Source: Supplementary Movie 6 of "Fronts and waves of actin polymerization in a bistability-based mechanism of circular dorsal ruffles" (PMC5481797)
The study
Circular dorsal ruffles (CDRs) are actin-based, ring-shaped undulations of the top (dorsal) cell membrane, linked to the uptake of extracellular fluid in vesicles (macropinosomes). The authors film CDRs in cultured mouse NIH 3T3 fibroblasts and compare them with a mathematical model of actin and an inhibitor of its polymerization.

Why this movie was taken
It is an experimental example of one CDR, to set beside a simulation of the model. Live cells at 37 °C and 5% CO2, with no growth factor (PDGF) added. The line is NIH 3T3 or its NIH 3T3 X2 derivative; which one is not stated for this movie. Single panel, phase contrast, no fluorescent marker. In phase contrast the CDR wavefront appears as a dark line or ring; the paper describes macropinosomes as white spots in another phase contrast sequence. The printed clock runs from 0.00 to 27.00 min, so about 6 s apart (calculated). Scale bar 25 µm.

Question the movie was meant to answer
How do the position and shape of the CDR wavefront behave over time relative to the cell edge, and do macropinosomes form or not?

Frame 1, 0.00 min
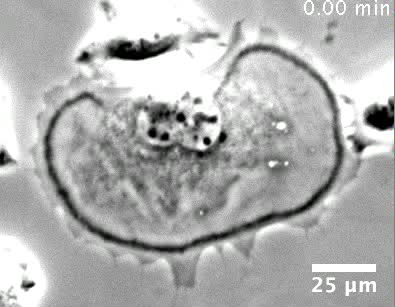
This spread fibroblast carries an actin wave in its dorsal cortex. In a CDR, branched actin polymerization, typically Arp2/3-driven under Rac and phosphoinositide signalling, pushes the top membrane into a ridge. Polymerization at the front followed by inhibition and disassembly behind it could make the ridge travel without the cell moving, which is the idea behind an actin-inhibitor model. In other cells, CDRs often contract and close, sealing off fluid as macropinosomes; in some fibroblasts they instead stall near the cell edge (PMC4289068). The movie tests which of these this wave does, without PDGF stimulation.

The wave is already mature and very large: the dark wavefront, a ridge thick enough to stand out in phase contrast, follows almost the whole periphery of a cell more than 100 µm across. It stays roughly 5-8 µm inside the thin, scalloped margin, enclosing the flat lamella. The ring is open where its ends meet the nuclear region and the bright halo of a thick, rounded neighbour, perhaps because the wave rarely crosses there or because the halo hides it. Two rounded compartments with dark bodies are probably nuclei with nucleoli. A few white spots inside the ring could be earlier macropinosomes, but one frame shows neither their origin nor the wave's direction.

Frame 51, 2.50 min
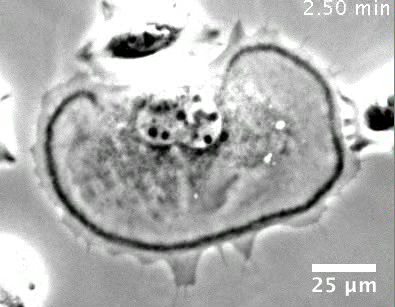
The actin wave holds its place near the cell edge instead of sweeping inward and closing. Over 2.5 min most of the front stays within about a micrometre of its starting position, and it remains dark and continuous, so the ridge is being sustained. In actin waves generally, that requires ongoing assembly to balance disassembly, but this contrast cannot show turnover. A ridge that stands still is not behaving like a free excitable pulse, which has to keep travelling; other fibroblasts also hold stalled CDRs near the edge, where they fluctuate around one position (PMC4289068).

The front does reshape locally. A small kink along the lower margin smooths out, the left shoulder moves outward by about 1.5 µm, and the upper flank facing the right-hand neighbour flattens and shifts inward by one or two micrometres, leaving a corner below it. The free end on the left curls into a hook. These changes suggest slightly different local speeds, probably reflecting local differences in actin, inhibitor or membrane tension.

No new white spots appear along the front. Existing ones persist: the lower group gathers and moves about 2-3 µm toward the nuclei, and the small one below it about 6 µm, consistent with inward transport of older macropinosomes, though their identity is unproven.

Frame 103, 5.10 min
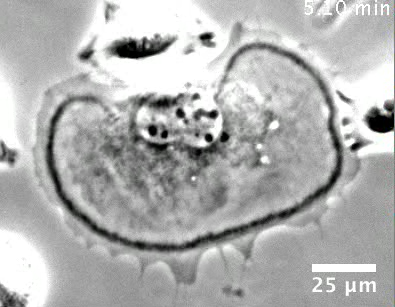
The actin wave remains pinned near the cell margin and still shows no overall collapse. Most of the lower and right front stays within about a micrometre of its earlier position, though the lower-right corner rounds and a shallow dent appears in the flank facing the right-hand neighbour. The left shoulder drifts inward by one to two micrometres, widening the thin rim outside it.

The larger change is at the free ends. The left hook opens and reaches toward the nuclei, while the opposite end becomes traceable further down beside them. The wave tips may be recruiting actin into neighbouring cortex, but a shrinking halo could also be uncovering ridge that already existed, especially on the right.

No new white spot pinches off at the front. The small spot below the nuclei moves about 7 µm toward them, the upper one shifts about 2 µm inward, and the lower group separates into distinct spots. This strengthens the case for inward vesicle transport, probably along microtubules.

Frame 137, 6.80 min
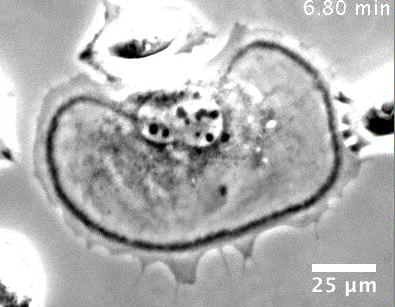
The actin wave extends at its left tip and briefly runs over the nuclear region, while its long peripheral front stays near the cell edge. From about 5.2 min a thin dark line continues from the left hook across the left nuclear border and reaches the paired nucleoli, roughly 6 µm in; it persists for over a minute and weakens by 6.8 min. Between about 6.4 and 6.8 min the arm outside the nucleus straightens and darkens up to the border, a gain of roughly 12-15 µm. This cytoplasm was already visible, so halo shrinkage is now a weaker explanation than actin assembly spreading in dorsal cortex. Because the thin line joins the arm, it is probably a weak ridge above the nucleus rather than a nuclear fold, so the raised cortex there does not fully block the wave. In other fibroblasts CDRs usually avoid the nuclear region and rarely cross it (PMC4289068).

The opposite tip does the reverse. Its lower stretch beside the nuclei fades by roughly 10 µm, so its earlier downward exposure was not lasting; the ridge may be disassembling, or the bright perinuclear region may be masking it. The dent facing the right-hand neighbour straightens, as if local front speeds are evening out.

No macropinosome visibly forms at the front. The small spot below the nuclei stops advancing, and several older spots look dimmer at the end, from either shrinkage or focus.

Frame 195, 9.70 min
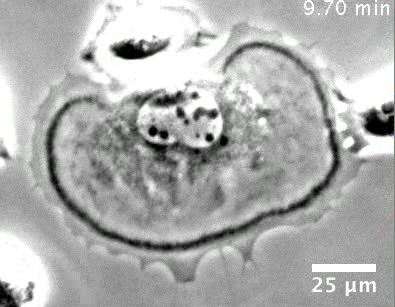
The wave's free tip proves unstable while the peripheral front persists. The left tip loses its contact with the nucleus within about half a minute. From about 8.5 to 9.4 min a thin line reappears across the left nuclear border and again reaches the paired nucleoli, joined only faintly to the arm; it then fades, and at 9.70 min the arm ends about 12 µm short. Cortex that just carried a ridge therefore lost it without the cell body moving, which fits local disassembly, perhaps as inhibitor builds up. The second crossing shows that the cortex over the nucleus supports a ridge weakly and briefly, so the tip is neither steadily extending nor simply stopped by the nuclei.

Elsewhere the front stays dark and close to the edge. Its flank facing the right-hand neighbour retreats by another 1.5-2 µm, and the lower-right stretch bends inward by one or two micrometres and becomes wavy.

No white macropinosome appears. The largest older spot moves about 3 µm toward the nuclei, and the group below it fades. A dark body that sweeps outward at roughly 20-25 µm/min crosses the front and the margin, so it is a particle drifting over the cell, not a vesicle.

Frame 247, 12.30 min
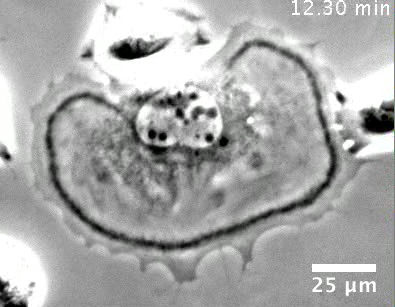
The wave reinvades cortex it had abandoned. Its left tip stays short of the nucleus until about 10.5 min, then grows roughly 12-15 µm along nearly its earlier route, reaching the nucleus by about 11.45 min. A short line inside the left nuclear border appears from about 10.9 min, before the arm is clearly continuous with it, and fades by about 12.2 min, so the ridge can also re-form weakly over the nucleus. By 12.30 min the arm runs down beside the nuclear border, still joined to the peripheral front. Loss followed by regrowth fits cortex that recovers after a refractory period, probably as inhibitor decays and actin can assemble again. Phase contrast cannot show inhibitor, so changing membrane height or tension remains possible.

The opposite tip loses its hook and shifts inward about 2 µm. Below it, a dark segment flickers beside the right nucleus from about 10.4 to 11.2 min without lasting. The flank facing the right-hand neighbour moves inward by about 2 µm while the upper-left shoulder moves outward by about 1.5 µm; the wavy lower-right stretch smooths. The lower front holds its place near the margin.

No macropinosome visibly forms at the front. The largest older spot moves another 4-5 µm toward the nuclei, supporting continued inward transport.

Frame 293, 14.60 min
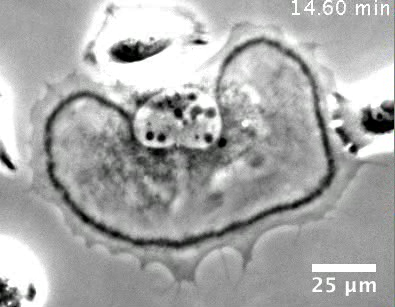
The wave now rebuilds its right-hand arm, so both free tips end against the nuclei. That tip flickers faintly downward near 12.7 min and falls back. From about 13.05 min it grows roughly 15 µm, reaching the border of the right nucleus by about 14 min, then darkens. It reoccupies the side of the nuclei where a ridge faded around 6.8 min, so loss and regrowth have now occurred at both ends. This fits actin reassembling in recovered cortex, although the neighbour's bright halo lies close enough to blur the exact timing.

The left tip meanwhile keeps its contact and darkens along the nuclear border. Neither tip runs over a nucleus in this interval, unlike the thin lines seen earlier at the left. The raised cortex there therefore probably hinders the ridge part of the time without being a fixed barrier.

The peripheral front stays near the margin: a kink in its lower stretch appears, then largely smooths, and the flank facing the right-hand neighbour drifts inward by about another micrometre. No macropinosome forms; the largest older spot moves 2-3 µm further inward and shrinks.

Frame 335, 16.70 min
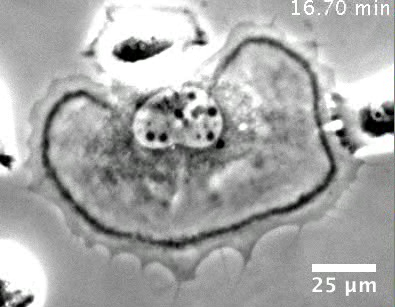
The wave loses its left arm again while the right one holds on, so the two tips run on separate local cycles. The ridge along the left nuclear border blurs by 15.3 min, is barely traceable at 15.65 min, and by 16.0 min ends roughly 10 µm short of the nucleus. The ridge pales in place rather than sliding back, and the nuclei stay put. This fits actin disassembling locally as inhibitor accumulates, after about four minutes of contact. The nuclear region may limit how far a tip grows, but reaching it does not anchor the tip.

The right arm swings a few micrometres toward the upper neighbour, straightens and thins. It still meets the top of the right nucleus, though that halo makes its end uncertain.

The long peripheral front stays dark near the margin, its left side shifting outward by about a micrometre as the spiky upper-left edge becomes smoother. No macropinosome forms at the front, even where the arm collapsed; the largest older spot persists.

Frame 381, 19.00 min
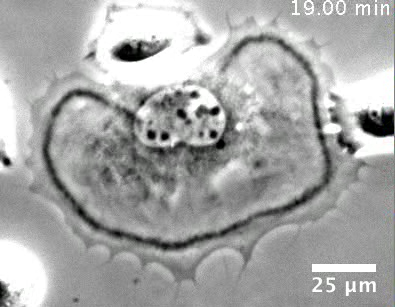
The wave's two arms swap states: the left ridge rebuilds to the nuclei while the right one withdraws. The left tip is still short at 17.45 min, reaches toward the left nucleus by about 17.85 min, and then darkens along this roughly 9 µm path. This is its third firm contact, besides briefer faint ones, and comes about two minutes after the last loss. Repeated loss and regrowth along nearly the same route supports dorsal cortex that recovers and reassembles actin, though the irregular timing argues against a strict clock.

The right arm's lower end fades by about 17.1 min and finishes roughly 8 µm short of the nuclei. Local disassembly after about three minutes of contact is likely, although the neighbour's halo obscures its exact end.

The peripheral front remains dark near the margin. The lower-right corner pulls inward by about 2 µm and rounds, while the top of the upper-right lobe moves outward by about a micrometre as the edge there extends more spikes. No macropinosome formation is visible: a bright patch that sweeps from beside the left arm to the lower-left front within seconds near 18.5-18.6 min is gone by 19.00 min, probably passing debris.

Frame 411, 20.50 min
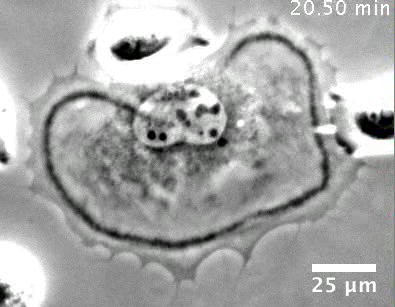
The wave now runs over the nuclear region again, more strongly than in its earlier brief crossings. The left arm first weakens just outside the left nucleus, from about 19.25 to 19.5 min, then darkens again. By 19.75 min it crosses the border, and a fainter ridge runs roughly 6-8 µm over the nucleus, above the paired nucleoli; by 20.50 min its inner end has blurred. Because this line is continuous with the arm, dorsal actin assembly above the nucleus is more likely than a change inside it. The raised cortex there probably supports the wave only weakly or intermittently.

The right arm stays detached and its tip shortens by a few micrometres, so the two ends remain out of step. The right-hand lobe reshapes as a whole: its top moves outward by about 1-2 µm while the flank facing the right-hand neighbour shifts inward by 1-2 µm. The lower-right corner sharpens, and the lower front holds near the margin.

No rounded macropinosome visibly forms. A small phase-bright patch does appear about 5 µm inside the right flank from about 19.5 min; it stays there in line with the neighbour's bright processes, so contact or a membrane fold is more likely than an internalized vesicle.

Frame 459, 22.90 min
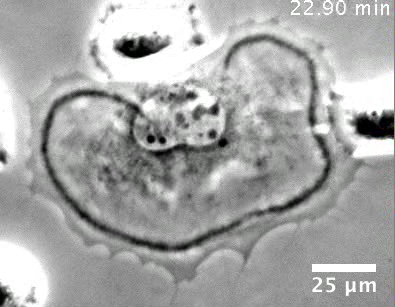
The wave now keeps an actin ridge running over the nuclear region, strengthening the case that raised cortex there can carry it. By about 21.3 min the left arm darkens across the left nuclear border and bends toward the paired nucleoli. It holds this path to 22.90 min, reaching roughly 10 µm past the border, so this crossing outlasts the earlier ones.

The right arm restarts. Its tip grows from about 22.1 min, and a thin, faint ridge touches the right nucleus near 22.5 min. By 22.90 min that lower stretch is barely traceable while the upper part stays dark, suggesting that actin assembly there was too weak to sustain the contact.

The lower-right corner rounds again, and the lower front moves outward by about a micrometre, still near the margin. The bright patch inside the right flank stretches into a band about 10 µm long that points at the neighbour, while the dark front between them stays continuous. It does not round up or move inward as a vesicle would, so it is probably a fold or overlapping process. No macropinosome visibly forms. The largest older spot disappears between 21.7 and 22.1 min, perhaps through fusion with another compartment, collapse or loss of focus.

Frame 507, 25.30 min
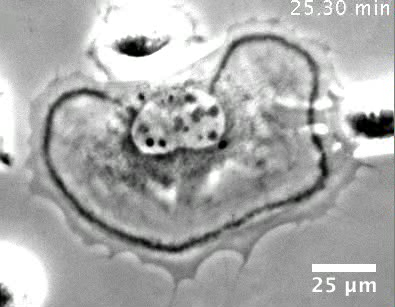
The wave's two arms swap states again: the left one leaves the nuclear region as the right one rebuilds to it. From about 23.7 min the ridge over the left nucleus fades, and by 24.5 min the arm ends short of the border, finally by some 6-9 µm. The nuclear outline then becomes clear while the paired nucleoli stay put, which supports the ridge having lain in the dorsal cortex above. Local actin disassembly after about three minutes of crossing is likely, consistent with inhibitor build-up.

The right arm grows roughly 10 µm, reaching the right nucleus by about 24.5 min and then darkening, so this contact is firmer than the brief one at 22.5 min. The arms may only appear coordinated, since earlier cycles overlapped irregularly.

The lower-right corner moves inward by 1-2 µm and sharpens, while the left and lower fronts hold near the margin. The bright band inside the right flank lengthens to about 14 µm, and from about 23.5 min a second bright lobe emerges just inside the front opposite a neighbour process. Both line up with that cell's processes across the dark front, so they probably mark overlap or membrane folds pulled at the contact. No rounded, inward-moving macropinosome visibly forms.

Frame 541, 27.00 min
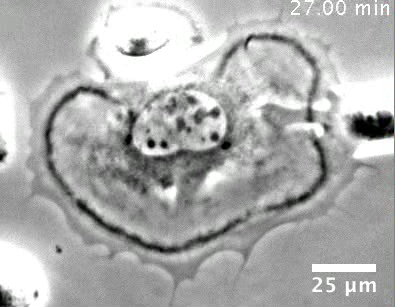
The wave's arms trade states once more: the right one disassembles while the left one starts to rebuild. The right arm still meets the right nucleus near 25.85 min, then its lower end pales in place and finishes about 6-7 µm short by 27.00 min, after roughly two minutes of contact. The left arm sends a faint ridge a few micrometres back to the left nuclear border by about 26.15 min, though dark granules moving along that border blur its end. Recovery and exhaustion of local actin assembly explain both, but the swap does not prove that the arms are coupled.

The front also kinks at the upper-right lobe: a sharp corner forms on its outer shoulder near 26.7-26.9 min and smooths, and from about 26.85 min a small inward hook appears at the top, where the thinning right arm meets the darker front. Both last only seconds here, so they show local instability rather than a proven break. At the right flank the two bright bands reach about 20 and 10 µm inward, and the lower one now interrupts the dark line, either covering the ridge or replacing it.

The lower-right corner rounds, and parts of the lower front thin. Over 27 min the wave has stayed a long open ring without collapsing: the lower and left fronts shift by no more than about 5 µm, while the right flank moves inward by 8-10 µm and the top of that lobe outward by 4-6 µm. No macropinosome visibly forms. This supports a sustained edge-following wave, with its main instability at the free ends.

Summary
In a CDR, actin assembly (typically branched and Arp2/3-driven) raises a ridge of dorsal membrane, while inhibition and disassembly are thought to end it locally. This fibroblast, over 100 µm across and apparently binucleate, sustains one such ridge for 27 min without added PDGF.

The wave is already mature at 0.00 min and follows most of the margin. Its left and lower fronts fluctuate by a micrometre or two and end within about 5 µm of where they started. The right-hand lobe reshapes slowly: its flank moves inward by 8-10 µm while its top moves outward by 4-6 µm.

The free tips are less stable. The left arm firmly reaches the nuclei near 6.8, 11.5 and 17.9 min. Thin lines also run over the left nucleus at about 5.2-6.7, 8.5-9.4 and 10.9-12 min, before a stronger crossing at 19.5-23.7 min that is gone by 24.5 min. The right arm gains and loses contact irregularly. By 27.00 min the ridge has thinned in places, a brief hook has formed at the upper right and a bright band interrupts the flank, so it may be starting to break up.

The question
The wavefront follows the cell edge as a long open ring and does not contract and close. This fits wave pinning: the front stalls near the boundary instead of travelling on. In the paired simulation an expanding front likewise ends as a stationary ring at the domain edge, and other fibroblasts hold stalled CDRs near edges that fluctuate around one position (PMC4289068). A free excitable pulse would not stand still for 27 min. The movie begins after the front has arrived, so it shows the holding, not the approach. The right flank is a partial exception: its rim widens, although the visible margin also seems to draw back there beneath the neighbour's halo.

No macropinosome visibly forms at the front. White spots present at 0.00 min move inward, the largest by about 17 µm before it is lost by 22.1 min, and no new spot repeats this. Bright bands inside the right flank after 19.5 min line up with a neighbour's processes and do not round up or move inward. The movie answers the position and shape part clearly, but the macropinosome part only partly, because small or out-of-focus vesicles could be missed without a fluid marker.

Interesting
1. The tips repeatedly lose and regain nearly the same paths, left and right often out of step, while the rest of the ring stands still. Local refractory recovery could explain the tips, but so could fluctuation at the open ends of a pinned front. I am confident of the cycling but not of the cause; imaging an F-actin reporter with an Arp2/3 reporter, then adding CK-666 acutely, would test it.

2. A ridge runs over the left nucleus several times, although CDRs usually avoid this region and rarely cross it (PMC4289068). Cortex above nuclei may carry the wave weakly instead of blocking it. I am moderately sure, since phase contrast overlays heights; confocal z-stacks of labelled actin would place the ridge.

3. The right flank retreats where a neighbour's processes approach, and bright bands later cross the front there, while the left front stays put. Contact might lower local Rac activity or change membrane tension. The drift is clear but the link is a guess, because one cell cannot separate contact from cell shape. Comparing isolated cells with paired cells on micropatterns, using a Rac sensor, would test it.

